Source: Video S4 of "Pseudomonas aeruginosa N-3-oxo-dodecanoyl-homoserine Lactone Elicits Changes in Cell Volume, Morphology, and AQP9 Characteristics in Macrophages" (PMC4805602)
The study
The authors expose human primary macrophages, grown from blood donor monocytes for 7-8 days, to 3O-C12-HSL, a quorum sensing signal molecule of the bacterium Pseudomonas aeruginosa. They ask whether it affects cell shape, area and volume, and the water channel aquaporin 9 (AQP9).

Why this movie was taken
It is the inhibitor-only condition in a set of five live 2D movies. The cells received 25 µM HTS13286, an AQP9 inhibitor, without 3O-C12-HSL. The other movies show vehicle (0.02% DMSO), 10 or 50 µM 3O-C12-HSL, and 50 µM 3O-C12-HSL plus inhibitor. The cells sit on a glass-bottom dish in serum-free medium at 37°C and 5% CO2, filmed with a JULI bench-top microscope inside the incubator. The picture is greyscale, with no fluorescent marker, and has a single panel. One image was taken per minute for 3 h (180 frames). No clock or scale bar is visible in the frames supplied.

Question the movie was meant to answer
Do macrophage area, shape, polarity, protrusions or motility change over 3 h with the AQP9 inhibitor alone, and if so, how?

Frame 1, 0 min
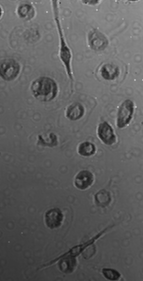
These human macrophages, matured from blood monocytes, keep reshaping themselves as they probe the glass. In macrophages generally, branched actin polymerising under the membrane pushes out thin lamellipodia, adhesions anchor them, and myosin-driven contraction retracts the rear. AQP9 passes water and small solutes such as glycerol. Work in other motile cells suggests that water entry through it at the front helps swell the membrane away from the cortex, making room for actin filaments. HTS13286 should reduce that flux, so this condition asks how much spreading, polarity and motility persist when AQP9 is inhibited without the bacterial signal.

The population starts attached and varied. Many cells have a compact, thick body, dark in this unlabelled image, with a paler interior that is probably the nucleus or vacuoles. Some bodies sit within a very thin lamella: in the close-up, one cell has a faint margin on both sides, while the cell below it extends a broad sheet mainly to one side, suggesting polarity. Two spindle-shaped cells are already strongly elongated, with long tapering processes at both ends. This diversity therefore cannot be credited to a change during the movie; each cell must be compared with its own starting shape. Faint lamella edges make true cell area easy to underestimate.

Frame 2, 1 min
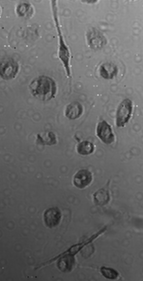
Over this first minute, the macrophages make at most small changes at their edges while cell bodies keep their positions relative to one another; the shared slight displacement is field drift, not migration. A short, dark rod now stands at the margin of the compact round cell just below the two oval cells, where the outline was smooth before. It is more likely a particle that has settled against the membrane than a protrusion: it is as dense as the cell body, appears complete within one interval and has no lamella or taper at its base. A macrophage that senses such an object could bind it, but one minute cannot show that.

The pale cell lower down shows a sharper tapering process, and the diagonal spindle cell's upper tip looks shorter. The illumination also brightens over this minute, which alone could alter such thin structures.

The broad lamella beside the central round cell keeps much the same outline. One minute cannot show an effect on area, polarity or motility.

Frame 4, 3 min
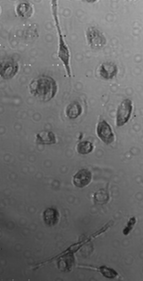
The macrophages stay where they are over these two minutes, and their bodies keep nearly the same outlines, so no clear spreading, rounding or migration has begun with the inhibitor present. The best candidate for real remodelling is the small angular cell left of centre: its ragged, pointed side becomes a straighter, box-like margin, probably from small actin-driven shifts at its edge.

Thin processes change contrast together: the diagonal spindle cell's upper arm turns paler and seems longer, while the link between the lower right cell and its neighbour stands out more. A focus change explains this better than simultaneous growth or retraction.

The rod beside the compact round cell swings upright and now stands just clear of the cell, which confirms a loosely held particle. The beaded dark body at lower right arrives abruptly and then stays put. It probably settled from the medium as debris or a cell fragment, since crawling could not bring it there so fast. The macrophages are therefore meeting particulate material as well as bare glass.

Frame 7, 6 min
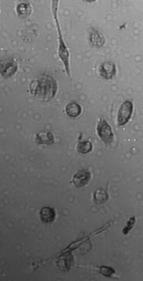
Individual macrophages now change shape and position independently, so edge remodelling and short movements continue with the inhibitor present. The small round cell left of the two oval cells goes from a slanted oval inside a faint outer margin to a compact disc with a sharp rim, while the margin fades. It has probably pulled in a thin lamella, with cortical actomyosin rounding the body, though focus could exaggerate the crisper edge.

The dark cell above the diagonal spindle cell shifts away from its neighbours, by roughly a fifth of its width and mostly by 5 min. A faint arc on its trailing side disappears as its body rounds, which suggests the rear released and the body recoiled or crept forward. The right-hand oval cell broadens, and a faint arc beside it may be a new lamella edge.

The angular cell is ragged again, so the straightening I noted at 3 min was only a brief fluctuation. The spindle cells remain elongated, and the population shows no common response.

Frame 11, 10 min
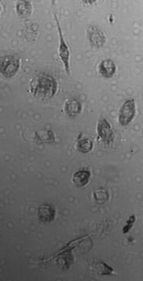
The upper spindle macrophage begins to withdraw its long process. Until about 8 min its arm runs out of the field; it then thins, and by 10 min it tapers to a fine tip within view while the body stays put. Weakening tip adhesions and actomyosin pulling could do this.

The other thin processes are less certain. The diagonal spindle's upper arm loses definition from its tip inward from 7 min and the opposite arm then fades, but a grainy trace marks the upper arm's full former path, so focus or compression may explain this better than shortening. The lower right cell loses its link to its neighbour as its oval body becomes a wedge.

The left oval cell's lower end turns from smooth to ragged and reaches slightly outward, probably as a ruffling lamella. A dark particle reaches its flank at 8 min and stays; no engulfment is visible.

The rounding I noted at 6 min did not last: the small round cell's rim softens again. The arc beside the right oval cell also disappears after peaking at 7 min, so it was not a lasting new lamella.

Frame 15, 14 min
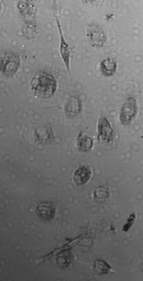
The upper spindle macrophage keeps drawing in its long arm, whose dark part now ends well inside the field; a faint forked trace beyond it at 11–12 min may be retraction fibres left on the glass. A small grainy bulge stands on its flank, perhaps a ruffle.

Other macrophages may be flattening. The central round cell lengthens by roughly a fifth from 11 min onward while its dark rim fades. A thinner body bends light less, so actin-driven spreading may have redistributed its volume over more glass; area alone cannot show swelling. The right oval cell also pales. The round upper-right cell barely changes size and stays dark-rimmed, so the loss of contrast is not equal in all cells, but cells of different height respond differently to focus and this remains a weak argument.

The notched dark cell above the diagonal spindle fills out into an oval with pale spots, probably vacuoles. The lower right wedge becomes rounder but keeps its pointed tip. The diagonal spindle's lower arm is distinct again, so its earlier fading was not withdrawal. Cell bodies largely stay in place, showing reshaping without clear migration.

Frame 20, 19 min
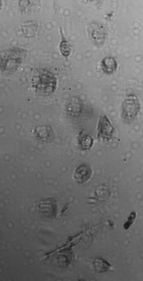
The upper spindle-shaped macrophage is losing its elongated form, the clearest retraction so far with the inhibitor present. Its lower process shortens progressively from about 14 min and its body becomes a compact oval by 18 min, while the upper arm shrinks to a short stalk. The body hardly moves, so this is collapse of both processes rather than migration. Probably adhesions at the tips weaken and actomyosin tension draws membrane and cytoplasm back into the body.

Two macrophages meet new particles. A dark rod settles beside the cell above the diagonal spindle at about 16 min and then lies within half a body width of it. Another particle now sits at the tip of the diagonal spindle's upper arm, which can be traced all the way to it, so that arm has not been withdrawn.

Other cells differ. The left-edge cell broadens into a pale fan, probably a lamella, and the left oval cell becomes more triangular with a flatter base. The right oval cell widens and pales; the dark bands that now cross it also begin to appear in other bodies, so they are more likely a focus effect than ruffles.

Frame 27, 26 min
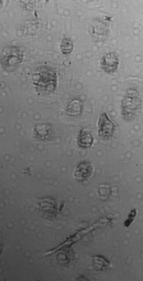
The upper spindle macrophage completes its retraction: its remaining stalk shortens steadily and is gone by 24 min, leaving a compact oval body in nearly the same place. Actomyosin has probably drawn the last process into the body after its tip detached. The diagonal spindle keeps both arms, so elongation is not lost across the population.

Several macrophages come into contact with debris. The rod beside the cell above the diagonal spindle closes in until it lies at that cell's margin; the upper of the upper-right pair gains a star-shaped fragment at its rim; and the pale cell near the top left has one above it. Receptors on a thin cell margin could bind such particles and draw them in, though drift may have brought them there.

The left-edge macrophage draws its fan back into a compact oval, so that spread was brief. The right oval cell's upper end extends, and a faint arc ahead of it strengthens from 24 min and may be a thin lamella's edge. Bands spread over many bodies together, and the round upper-right cell's dark rim fades; focus probably contributes to both. The shading that crossed the central cell was transient, so it says nothing about its lamella.

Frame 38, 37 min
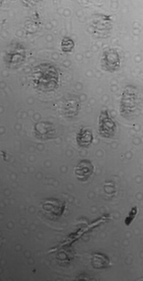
Macrophages now hold the particles they met. The rod is drawn flush against the cell above the diagonal spindle by 31 min and lies along its flank at 37 min, while the star-shaped fragment stays on the rim of the upper of the upper-right pair. Steady contact for 10 min suggests receptor binding; uptake cannot be resolved. In other human macrophage work, HTS13286 had no clear effect on phagocytosis of bacteria [PMC4558532].

The diagonal spindle macrophage remains strongly elongated. A curved edge rises beside its midbody from about 25 min, becomes clear by 32 min and persists. It could be a small lamella of the spindle, but a pale disc-like cell has lain against the opposite flank at the same level since the start, so the edge may be that neighbour spreading beneath it.

The small pale macrophage above this spindle makes steady headway, shifting toward the beaded body by about a third of its width while its neighbours stay put: good evidence of slow crawling. The central macrophage pales, loses its rim and gains a wider, faint margin from about 30 min, and the large upper-left cell gains a halo-like margin; flattening is plausible, but focus contributes.

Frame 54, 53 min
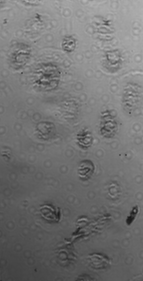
The diagonal spindle macrophage is giving up its stretched form, the second such loss with the inhibitor present. Its lower tip begins to draw in from about 43 min and faster after 50 min, while the body bows. Probably the lower tip lost adhesion and tension along the cell fell. The far tip, with its particle, keeps its place, so the cell has not fully retracted. The curved edge on its flank persists and sharpens. The short dark ridges that break up its outline run the same way as bands in every other thin cell, so they report focus rather than buckled membrane.

Two macrophages start to travel. The central cell edges away from the ovals toward the angular cell, and the upper of the upper-right pair shifts toward its partner while its fragment moves from the rim onto the body. The small pale cell creeps on.

An irregular arc beyond the large upper-left cell appears by about 45 min and persists, probably a lamella edge; the broad arc ahead of the right oval cell from about 48 min could belong to a neighbour beyond the field. The cell above the spindle contracts to an almond shape whose dark point is the rod it holds. Responses remain cell-specific.

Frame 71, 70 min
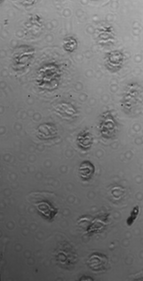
The diagonal spindle macrophage withdraws its lower process abruptly, most of the remaining length going between about 53 and 56 min, and then shortens slowly into a lobed body by 70 min. Such a snap fits sudden failure of the lower adhesions, with stored tension and actomyosin drawing cytoplasm toward the still anchored, particle-bearing tip. The curved edge on its flank stays in place as the spindle shortens past it, which suits a separate neighbouring cell.

The cell above it builds a new front. A thin, curved margin appears from about 62 min and widens into a broad fan by 70 min, while the body edges toward it. The captured rod stays at the dark end opposite, so the cell carries it at its rear. Branched actin is probably driving this lamella, with contraction behind, so a macrophage can still polarise with the inhibitor present.

The upper of the upper-right pair continues toward its partner with the fragment now well inside its outline. The large upper-left cell keeps its thin margin, and the small pale cell creeps farther. The strong arc ahead of the right oval cell is gone by 56 min. Extension and retraction still coexist, without a common population response.

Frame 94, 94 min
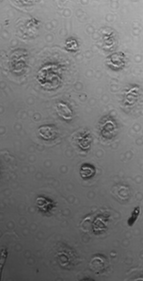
The macrophage above the former diagonal spindle crawls behind the front it has just built. The fan's edge keeps advancing until about 86 min and the body follows by nearly half its width, with the captured rod at its trailing side; only then does the front fade, from about 89 min, and by 94 min the cell is compact and ragged. Actin assembly and adhesion at the front were therefore productive for some twenty minutes before protrusion stopped.

The large upper-left macrophage spreads instead. Its thin margin widens into a nearly complete ring around the thick body by 89 min and holds, suggesting lamella growth in most directions without a dominant front. Its left neighbour also gains a margin. The central macrophage, now lying below the large cell after a slow shift of most of a body width, draws into a narrower oval.

The diagonal spindle rounds up further beside its pale lobe. The small pale cell moves on by about half its width, and the upper of the upper-right pair closes on its partner with the fragment near its centre. The blurred dark body passing at 82–85 min was probably floating above the glass. An elongated cell enters at the lower left edge, so spindle forms have not vanished.

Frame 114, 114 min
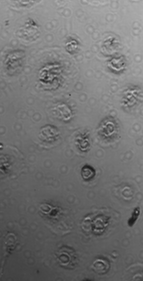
Several macrophages now build fronts and two crawl into view, further evidence that polarised migration persists with the inhibitor present. The elongated cell at the lower left edge moves its body by roughly one length into the faint margin already ahead of it, mostly by about 104 min, trailing a thin tail. Actin-driven protrusion probably set its direction, with actomyosin bringing the body forward while the tail still adhered. At the mid-left edge another cell's thin fan widens, and its dark body follows.

The dark, ragged macrophage reverses its polarity. It first lengthens; a new margin appears beyond the dark end, where it holds the rod, from about 101 min and becomes a broad lamella by 111 min. The end that trailed during its last advance now leads, so fronts are rebuilt in new places, and a bound particle does not prevent this.

The pale oval below the large upper-left cell broadens, as does the upper cell of the upper-right pair, consistent with flattening. The round cell at the centre of the field, unlike them, draws into a smaller, dark, angular body, probably by cortical contraction or loss of adhesion. Responses remain cell-specific.

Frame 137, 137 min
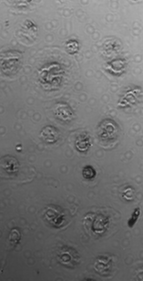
Several macrophages now complete the step from protrusion to body advance, so polarised crawling continues with the inhibitor present. In the dark, ragged cell above the two-lobed one, the body moves steadily into its lamella by about a third of its width, mostly between 118 and 133 min, narrowing the gap to the front. As in its earlier advance, the front probably adhered well enough for actomyosin to bring the body forward.

The mid-left macrophage advances too behind one broad front, whose clearest part moves from the side facing the field centre to its lower side between about 122 and 130 min. Actin assembly has probably shifted along the same edge. The lower-left migrant creeps on and shortens to a more compact oval, but a thin tail still runs back from it, so its rear remains tethered.

Elsewhere, the lower cell of the upper-right pair draws out a point and the smooth disc-like cell near the bottom becomes ragged, probably through ruffling. The large upper-left cell keeps its spread margin. The round cell at the centre of the field becomes a small, evenly dark disc while its neighbours stay spread.

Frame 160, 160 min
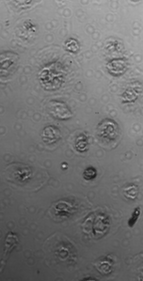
The mid-left macrophage now crawls with its front and body advancing together. Its body moves by more than half its width toward the compact round cell, while the thin margin ahead advances by a similar distance and by 152 min sweeps around the leading side as a broad fan. Actin assembly probably keeps renewing the edge while adhesion and actomyosin traction bring the body along.

The dark, ragged macrophage swings its front instead. A wrinkled edge appears along its upper flank by 141 min and widens into a lamella, and the body shifts that way, consistent with relocated protrusion.

The lower-left cell creeps forward, then slips back after 156 min, drawn out over a clear tail. Its rear is still tethered, so when the front loses its hold, tension along the cell probably pulls the body backward.

The disc-like cell near the bottom gains a broad lamella, whereas the lower cell of the upper-right pair withdraws its point. Its upper partner, which has crawled about one body length from its starting place with its fragment, now rests against it. Polarised motility still persists with the inhibitor present, though only in some cells.

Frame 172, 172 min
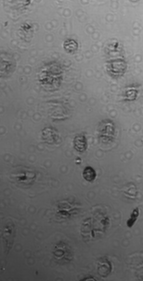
Most of these macrophages hold their ground over these twelve minutes, and the apparent loss of thin margins is not good evidence of collective retraction. The large upper-left cell's ring fades from about 164 min, and by 172 min the margins around the mid-left cell and the disc-like lower cell are hard to trace too. The bands that have long crossed every thin cell weaken at the same moment while the opaque beaded body looks unchanged, so focus has shifted.

The mid-left macrophage has probably paused: its body slows almost to a stop while its lower front remains visible until about 170 min, so adhesion may hold a front that actin is no longer pushing forward. The lower-left cell slips back further, is broad and ragged at about 163 min, and then stretches forward again into a slim teardrop by 172 min, so the backward slip was not a lasting retreat. The compact round cell becomes slightly oval and stays dark. The small bright particle wanders between cells, probably carried passively. Nothing here shows a common area or volume response to the inhibitor.

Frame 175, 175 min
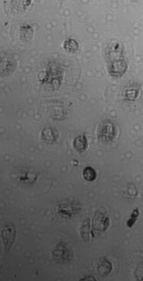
The macrophages have kept their thin lamellae: margins return around several cells within three minutes while the bodies barely move. Beside the large upper-left cell, a smooth arc is faint at 173 min and clear by 175 min, well outside the thick body, and the mid-left cell's curved front is traceable again on the side facing the compact round cell. The transverse bands fade in all cells over the same minutes. Actin could not plausibly rebuild such broad sheets on separate cells together, so this supports the focus explanation for the earlier loss.

The lower-left cell shows a clean teardrop outline with its tail still drawn out, so its rear probably remains tethered. The mid-left body stays put, consistent with a pause on an adherent front. In the two-lobed body, a sharper boundary now separates the slim lobe from the darker one. It may be a deep fold, but it suits two abutting cells better, the former spindle and the neighbour that lay beside it; division is not shown.

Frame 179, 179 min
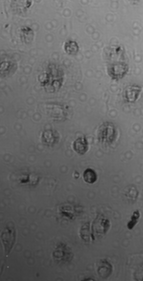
The macrophages finish the three hours much as they have behaved throughout, reshaping locally without a common area, volume or motility response to the inhibitor. Over these four minutes the bodies share a small field drift but barely move relative to one another. The lower cell of the upper-right pair becomes more ragged and slightly pointed at its lower end from about 177 min, perhaps a small new protrusion. The lower-left cell keeps its teardrop form, so its tail probably still holds. The large upper-left cell's arc pales again, which is too unreliable to call retraction.

In the two-lobed cell, the pale boundary persists while the larger lobe's square lower edge rounds off. This favours two abutting cells, though a deep fold remains possible. The small particle tumbles, turning from round to narrow and back, and drifts beside the compact round cell; no uptake is visible.

Protrusion, crawling and retraction therefore all occurred with HTS13286 present, but whether their rates changed requires the vehicle movie.

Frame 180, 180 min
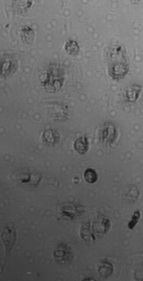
The macrophages make no clear collective change in this last minute: their bodies share a slight field drift but hold their relative positions, and the compact round cell stays small and dark.

The mid-left macrophage probably still has an adherent lamella. Its curved front, barely traceable at 179 min, is distinct again on the side facing the compact round cell, while its body does not advance. The edge appears farther out, but its earlier position is too faint to prove new actin-driven protrusion. The lower-left cell's tail can now be followed well beyond the teardrop body, so its rear probably remains tethered under tension; clearer contrast explains this better than rapid growth.

The small particle slips past the compact round cell by nearly half that cell's width and changes shape, consistent with passive tumbling rather than capture. The pale boundary in the two-lobed cell persists, leaving two abutting cells the likelier reading.

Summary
Macrophages move by pushing out actin-rich lamellae, anchoring them and pulling the body and rear forward with actomyosin. AQP9 is thought to ease protrusion by passing water at the front; in human macrophages HTS13286 almost abolished protrusions forced by added water [PMC3616121]. With HTS13286 alone, these cells kept reshaping individually for 3 h. The upper spindle cell withdrew its processes between about 8 and 24 min and became compact. The diagonal spindle drew in its lower arm from about 43 min, with a snap at 53–56 min, leaving a short body beside what is probably a neighbour. The cell above it bound a rod-shaped particle at 16–31 min, built a fan by 70 min and advanced behind it until about 88 min, then reversed polarity and advanced into a second front by 133 min. Other cells crawled steadily: the small pale cell covered about two body widths, and one of the upper-right pair moved about one body length carrying a fragment from its rim to its centre. Cells also entered at the left from about 94–114 min. The large upper-left cell held a wide, thin margin, while one central round cell condensed into a small dark disc by about 125–137 min.

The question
Partly. Shape, polarity, protrusions and position all change in individual cells, in different directions; broad lamellae, a tailed cell and repeated body advance show that neither protrusion nor crawling is abolished. In the vehicle movie, long tails are also lost within about 35 min, lamellae also come and go, and most cells likewise shift by roughly a body length or less, so nothing obvious sets the inhibitor apart. These few cells cannot exclude a change in rate. Net area is unproven: bands and loss of contrast rise and fall in all thin cells together, most strongly from about 40 to 170 min, while an opaque body in the same field stays constant, so focus is confounding. Volume cannot be read from 2D images. Tracking many cells per condition, with evidence that AQP9 was blocked, is needed.

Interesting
Both spindle cells present at the start collapsed largely in place, and tailed cells in vehicle lost their tails on a similar schedule. That points to handling, serum loss or medium change rather than AQP9 inhibition. The collapse is clear; the cause is a guess. Let dishes settle for an hour in serum-free medium before adding drug, and see whether spindles then survive.

At least two macrophages captured particles and moved with them, and one fragment travelled from the cell rim to its centre. Binding is fairly clear, uptake is not. HTS13286 had no clear effect on phagocytosis of bacteria in other macrophage work [PMC4558532]. Feed pH-sensitive beads and ask whether inhibitor alters binding, centripetal transport or internalisation.

One cell made two productive fronts in opposite directions, the former rear becoming the new front. I am confident of the sequence, not of the mechanism. Film actin and paxillin together by TIRF, and ask whether adhesion lifetime predicts when a front stalls and where the next forms.

